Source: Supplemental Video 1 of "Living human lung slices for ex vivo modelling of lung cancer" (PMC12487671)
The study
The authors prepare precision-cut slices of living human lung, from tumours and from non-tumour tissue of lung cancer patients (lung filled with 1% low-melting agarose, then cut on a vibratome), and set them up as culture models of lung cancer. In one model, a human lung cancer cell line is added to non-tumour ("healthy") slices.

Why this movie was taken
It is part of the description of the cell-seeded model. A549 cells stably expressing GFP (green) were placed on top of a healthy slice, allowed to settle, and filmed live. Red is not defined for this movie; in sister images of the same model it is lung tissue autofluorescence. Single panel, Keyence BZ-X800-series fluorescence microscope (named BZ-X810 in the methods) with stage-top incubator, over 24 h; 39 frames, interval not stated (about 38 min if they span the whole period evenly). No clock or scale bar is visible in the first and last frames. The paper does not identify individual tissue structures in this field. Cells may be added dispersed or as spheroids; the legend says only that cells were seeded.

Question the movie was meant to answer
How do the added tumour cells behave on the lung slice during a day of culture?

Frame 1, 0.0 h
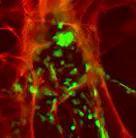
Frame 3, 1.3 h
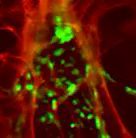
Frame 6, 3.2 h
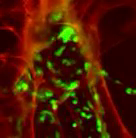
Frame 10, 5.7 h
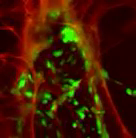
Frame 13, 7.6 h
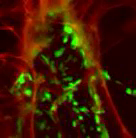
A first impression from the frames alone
The mass is first tied to both sides of the recess; its left link parts hours before it spreads along the right-hand band. Seen: from 0.6 to 2.5 h a thin, partly GFP-positive strand joins the left tissue shoulder to the mass. By 3.2 h there is a gap, leaving a small GFP-positive tip on the shoulder. The mass then sits against the right-hand band and opens down it from 6.9 h, while the tip fades and the shoulder's tapered edge becomes blunt by about 8.2 h. Inference: the mass may have been in a tug-of-war between two anchorages, and loss of the left one set the direction of spreading. The notes describe the cell reaching along this strand but not the break. Alternatives are a cell retracting on its own, or the strand moving out of focus.

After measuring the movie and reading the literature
Tumour clump drops left contact while moving right
One clump of lung cancer cells on a lung slice touched tissue on its left for a few hours and lost that contact at about 3-4 hours, but it had begun extending toward the right wall before the contact broke, so the break probably did not choose its direction.

This rests on one link, one clump and one movie, and the causal claim cannot be tested: there is no cut, repeat, force measurement or z-stack.

A bright clump of GFP-labelled A549 cells, roughly 40 um across by my estimate from the Fig. 6D scale bar, lies in a recess between two tissue bands. The first reader saw it tied to both sides, saw the left tie part, and suggested that this loss set the direction of spreading.

The observation holds. A connectivity measure across the bridge reads 116-129 grey levels from 0.6 to 2.5 h, 40 at 3.2 h, 9 at 3.8 h, then background, and three box choices agree. The right contact strengthens over the same hours. A green bead is left on the shoulder and fades over about six hours. Fig. 6D, the same field near the first frame, adds that the shoulder already had a tapered green tip, with a dark gap to the clump. The link was therefore made when the clump swung left and up by the second frame, and lasted about two to three hours. Drift is small; loss of focus is unlikely but not excluded.

The interpretation is not supported. A cell bulges from the clump's lower right at 1.9-2.5 h, while the bridge is intact. Registration gives rightward steps of 1.25, 1.5 and 0.5 px with the link intact, 1.5 and 0.25 as it parts, and 0-0.5 afterwards. Opening down the right band comes about 3 h later. The stump shows no snap, though sampling every 0.6 h could miss one.

Several measurements go the other way. Part of the early motion only undoes the leftward swing, so most net gain beyond the starting position falls across the parting. Component centroids speed up then at 4 of 5 thresholds, although merging of the right-hand cell contributes. The left edge also speeds up later at high thresholds. The order of events speaks against the release idea; the speeds do not settle it. Right attachment pulling the left link apart also remains possible.

I favour a clump that touches the shoulder, then transfers to the right band and spreads, losing the left contact on the way. Whether the link was a protrusion or a crossing cell cannot be decided.

The paper says only that cells migrate. The nearest work, on competing arms of single branched cells (PMC12757058), makes this at most a new setting for a familiar behaviour.

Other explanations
(1) Tug-of-war in which losing the left link sets the direction: about 12%. For: largest net gain beyond the starting position falls in f5-7, as the link fails; both contacts exist in f2-5. Against: right bulge precedes the loss; registered step at parting (+1.5) equals the f3-4 step (+1.5) with the link intact; about 3 h until opening.
(2) Reverse order: strengthening right attachment pulls the clump across and breaks the left link: about 15%. For: bulge and right contact rise from f4-6, before and during parting. Against: no force or repeat; passive loss looks the same.
(3) Strand moved out of focus and persisted: about 10%. For: widefield, no z-stack. Against: gap falls to 0-4 levels while stump and mass edge stay visible, with mass-edge gradient 71, 78, 83, 83 at f5-8.
(4) Drift, splice or display artefact: under 3%.
Identity of the link, a separate question: protrusion of the clump, or one cell crossing to the shoulder. For a crossing cell: lobe at f3-4, then a bead whose brightness survives parting. A body cannot be followed at this pixel size; I cannot choose.

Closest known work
Nearest: PMC12757058 (opened, matching passages): branched macrophages and endothelial cells on hexagonal networks choose direction by competition between arms, losing arms retracting. Same: several attachments, one lost as the body moves along another. Differs: single cells, engineered networks, activity measured; here one multicellular clump on human lung tissue with cause untested. 
PMC6863396 (opened, passages): rear retraction of cells including cancer cells in 3D matrix; single cells. 
PMC12442610 (opened, passages): spheroid wetting and cell detachment, breast line, flat substrates. 
PMC6414680, PMC12876308 (not opened; search listing): live imaging of resident cells in lung slices. 
Left as new: only the setting, one clump on a human lung slice.

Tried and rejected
My first draft said the release idea fails because the mass moved at an unchanged rate. Withdrawn as too strong: the new measurement shows that early motion partly undoes the f1-2 leftward swing and that component centroids speed up at 4 of 5 thresholds. Kymograph: red too weak and compression-limited to show a separate fibre. First bottleneck script, one-pixel seeds, gave an erratic 0 at f5 and crashed; region seeds and three boxes replaced it and agree within 8 levels. Mass centroid beyond f11 unusable because the mass splits. Searches found no report of this event in lung slices.

